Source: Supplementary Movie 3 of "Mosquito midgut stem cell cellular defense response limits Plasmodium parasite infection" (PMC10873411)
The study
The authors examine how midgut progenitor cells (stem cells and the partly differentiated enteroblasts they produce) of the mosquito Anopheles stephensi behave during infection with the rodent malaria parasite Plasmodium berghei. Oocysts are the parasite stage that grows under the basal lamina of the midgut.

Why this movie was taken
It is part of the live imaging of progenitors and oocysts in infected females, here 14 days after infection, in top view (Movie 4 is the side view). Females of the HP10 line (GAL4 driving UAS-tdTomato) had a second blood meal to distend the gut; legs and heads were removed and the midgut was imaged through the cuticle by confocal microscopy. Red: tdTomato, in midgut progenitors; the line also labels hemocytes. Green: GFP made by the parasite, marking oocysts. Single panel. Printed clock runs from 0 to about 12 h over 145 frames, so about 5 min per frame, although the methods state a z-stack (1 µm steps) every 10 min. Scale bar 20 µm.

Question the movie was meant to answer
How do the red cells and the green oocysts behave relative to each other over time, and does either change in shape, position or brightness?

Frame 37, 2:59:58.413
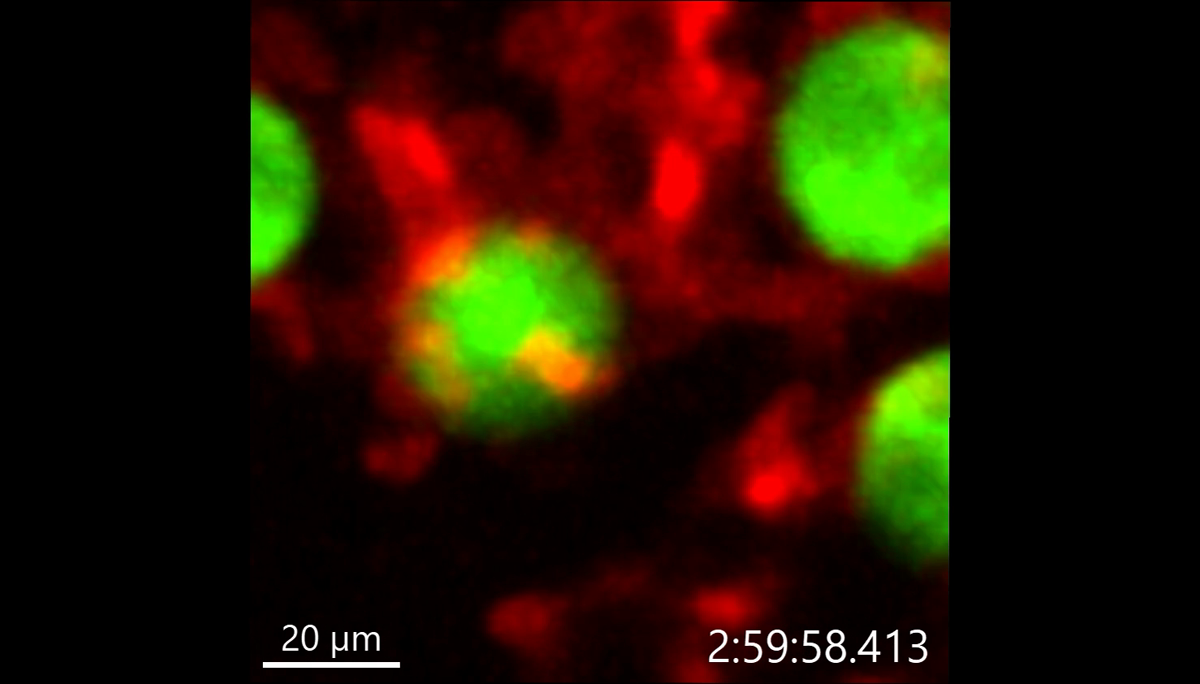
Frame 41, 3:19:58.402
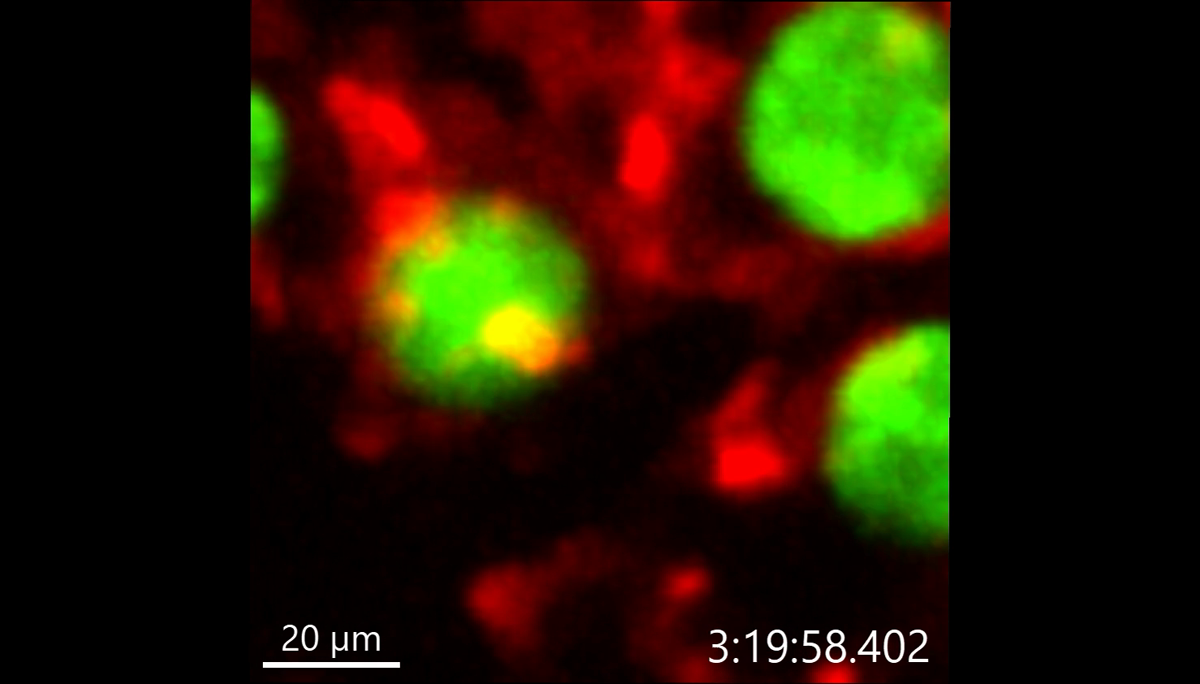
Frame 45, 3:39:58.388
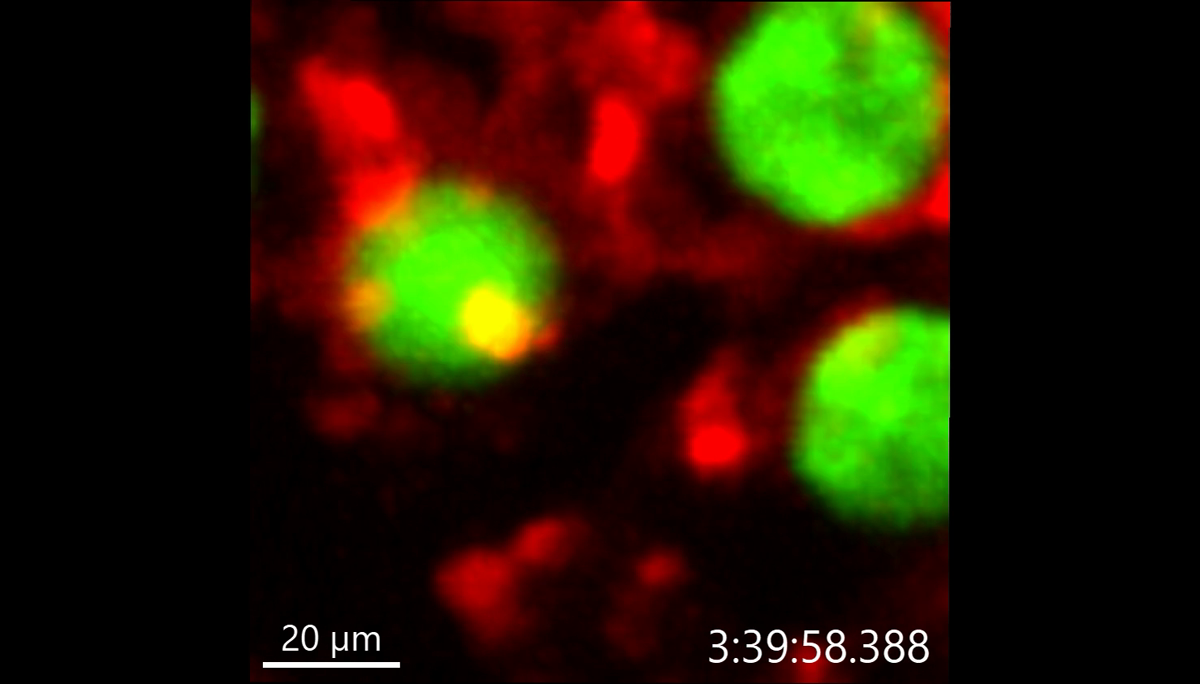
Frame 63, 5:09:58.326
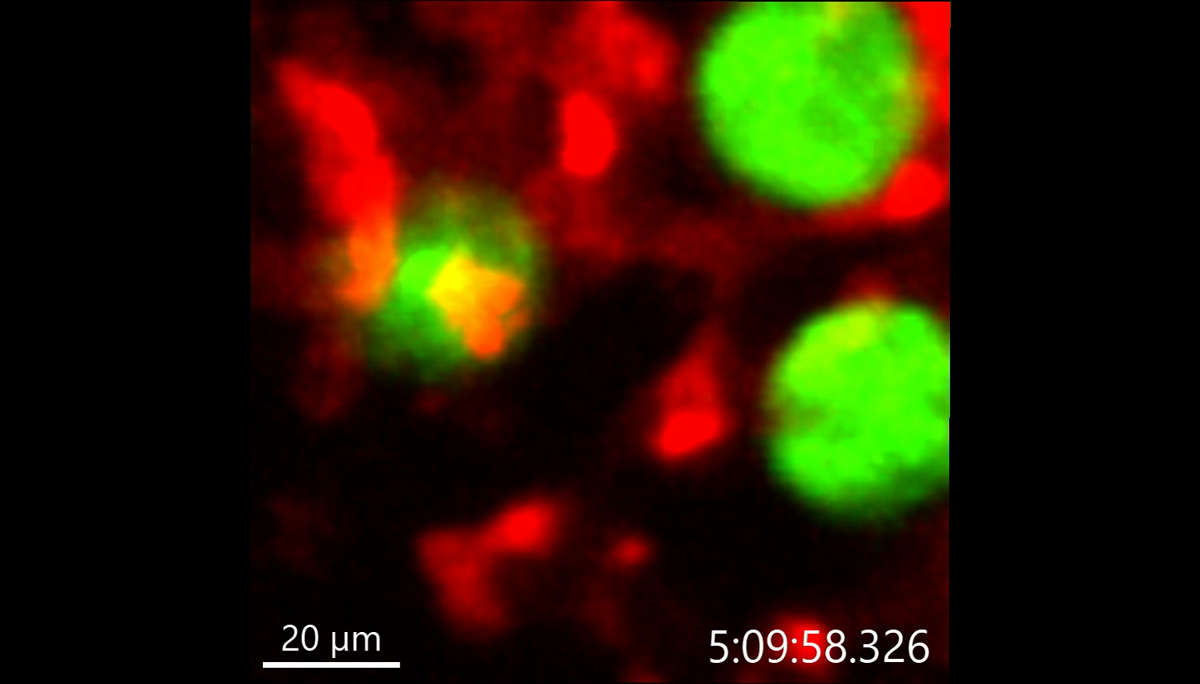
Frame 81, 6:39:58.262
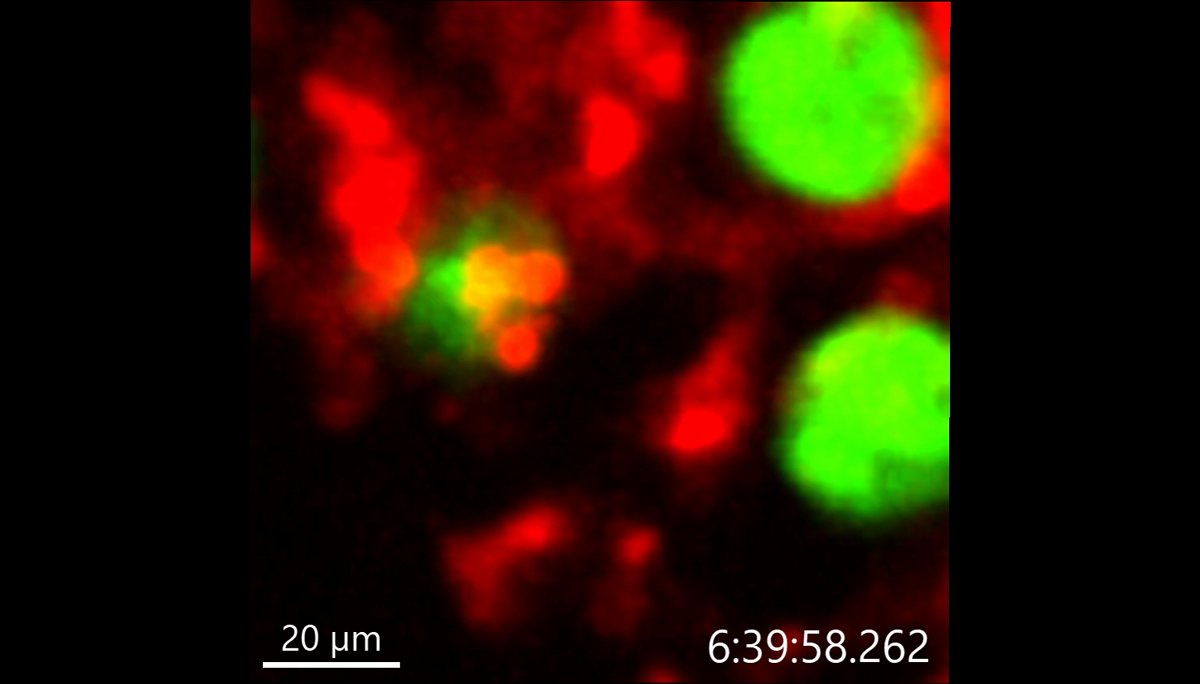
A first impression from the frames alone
Two separate tdTomato masses advance onto the oocyst together as its periphery loses GFP. Seen: at 4:25 the far-side mass is compact and the opposite margin carries only patchy tdTomato. By 4:45–5:05 a solid bar lies inside one margin and the opposite mass has become a larger lobed body. In the same interval GFP falls around the rim but stays bright between them, with a faint GFP bulge outside the bar. Neighbouring oocysts stay bright. Inference: synchrony at two separated sites suggests a shared trigger. The capsule may have given way so that both cells sank in, or one cell may have wrapped underneath and squeezed from both sides. Two independent attacks would not be expected to coincide. This bears directly on whether the cells break the parasite or follow its failure.

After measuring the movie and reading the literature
Malaria cyst shrinks suddenly between two gut cells
In one filmed mosquito a malaria parasite cyst shrank sharply within about 20 minutes while labelled gut cells on both sides moved in during the same five-minute interval, and two cysts in a second recording shrank just as abruptly without measured forward movement of labelled cells, so the two-sided "attack" may be a shared response to one collapse, although which came first cannot be told.

The decisive question, whether the labelled mosquito cells break the oocyst or follow its failure, cannot be settled from these files. It needs a capsule marker, faster stacks or progenitor ablation.

What is seen concerns one oocyst in two views. Its GFP was flat for 35 minutes, fell 31% between frames 57 and 61, and levelled off again. From the side it changed from a pear to a cone and lost an estimated 45% of its above-threshold volume. Neighbours stayed stable. The volume figure is approximate: GFP and apparent volume also drifted down and recovered hours earlier, and one earlier frame showed a 10% area drop.

Red edges moved inward on both sides in the same five-minute interval as the GFP edges. The coincidence is real but smaller than it looks. The left bar is mostly red already present becoming brighter. The right mass had grown slowly, and its top-view edge advance later reversed.

One collapse with cells moving along is my preferred reading, at about even odds. It rests mainly on a second recording. There one oocyst began to shrink within one frame and receded from a touching red cell that stayed still, and a second lost a third of its width in 15 minutes with almost no red on the collapsing flank. Abrupt shrinkage thus occurred in three of three oocysts that shrank, with labelled-cell advance in one of three. All three had some labelled contact, if only a faint speck in one.

Several measurements favour the paper's pressing account instead. Narrowing is greatest beside the red cells and nil at the deep base. Left red rises about seven minutes before the GFP falls and creeps for 25 minutes beforehand, though saturation may exaggerate this. The shoulder was indented long before. Pressing to breaking point, then collapse, would fit everything seen. Unlabelled cells and imaging stress are untested.

The source paper reports this oocyst as pressed by two progenitors until its cytoplasm escapes. Its panels are four hours apart and skip the step; referees questioned cytotoxic versus phagocytic roles. Rapid bursting of mature oocysts outside the mosquito and flexible, collapsible capsules are published, and an extra blood meal damages the basal lamina. What is left as new is the timing of one step and two further collapses without measured advance: a reason to test the order of events, not evidence that progenitors are bystanders.

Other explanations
1. Active two-sided pressing breaks the oocyst (paper's view), about 36%. For: narrowing graded toward the red cells; prior indentation; slight left lead and creep. Against: no compensating bulge (width at y=470 136 to 135 px, height 259 to 254 px), so volume is lost rather than displaced; abrupt shrinkage without advance in 2 of 3 oocysts. Pressing to breaking point followed by collapse would fit everything seen.
2. One cell wrapping beneath and squeezing from both sides, about 5%. For: simultaneous. Against: side view shows two bodies on either flank and no red below the oocyst; dim membranes would be missed.
3. Local movement, optical or display effects creating most of the step, about 6%. For: slow, reversible GFP and volume swings earlier. Against: stable neighbours and changed outline in side view.
4. Two independent attacks coinciding, about 5%. For: red creep at left only, gradual growth at right. Against: changes at both sites in one 5-min interval.
Causes of a breach not separated here: lesion by progenitors, capsule weakening, unlabelled cells or complement, second blood meal, imaging stress. No progenitor-depleted live control exists.

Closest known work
Nearest: PMC10873411 (source, opened): same event and the two-sided contact and GFP loss. Left over: the single-interval timing, the plateau-step-plateau course, and 2 of 3 oocysts shrinking without measured labelled-cell advance.
PMC5262382 (opened at passages): rapid bursting of P. berghei oocysts filmed at 30 s per frame in dissected midguts; same abruptness, but sporozoite egress ex vivo and no host cells followed.
PMC10721906 (opened at passages): flexible capsule, folds when cytoplasm shrinks, bursts in hypo-osmotic medium, collapsed capsules at 14 dpi; no progenitors or in vivo time course.
PMC8546690 (opened at passages): extra blood meal damages basal lamina and exposes early oocysts to complement; fixed times, mature oocysts spared.
PMC5540282, PMC11324593 (search abstracts only): late-phase immunity and melanization of oocysts.

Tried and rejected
Repeated frames: none. Drift: neighbours shift a few px. Bleaching: neighbours' top-view GFP 190-196 over the event. GFP spill: side boxes stay at 0; a box under the oocyst rises from about 3 to 8 grey levels while the base sinks about 17 px toward it, so release to the lumen is neither shown nor excluded. Side-view red strips: right rises 107 to 206 but moves with the GFP edge over an already bright cell; left does not rise, 141 to 117. Withdrawn from my first draft: calling y=410 free of red, and reading the volume figure as pure volume. Unexplained: GFP rise before shrinkage in oocyst A (1.57 to 3.71M, frames 33-76) and here (4.76 to 6.28M, frames 30-44); slow GFP fall in B before its step. Unresolved: 10-min stacks (Methods) or 5 min (clock).

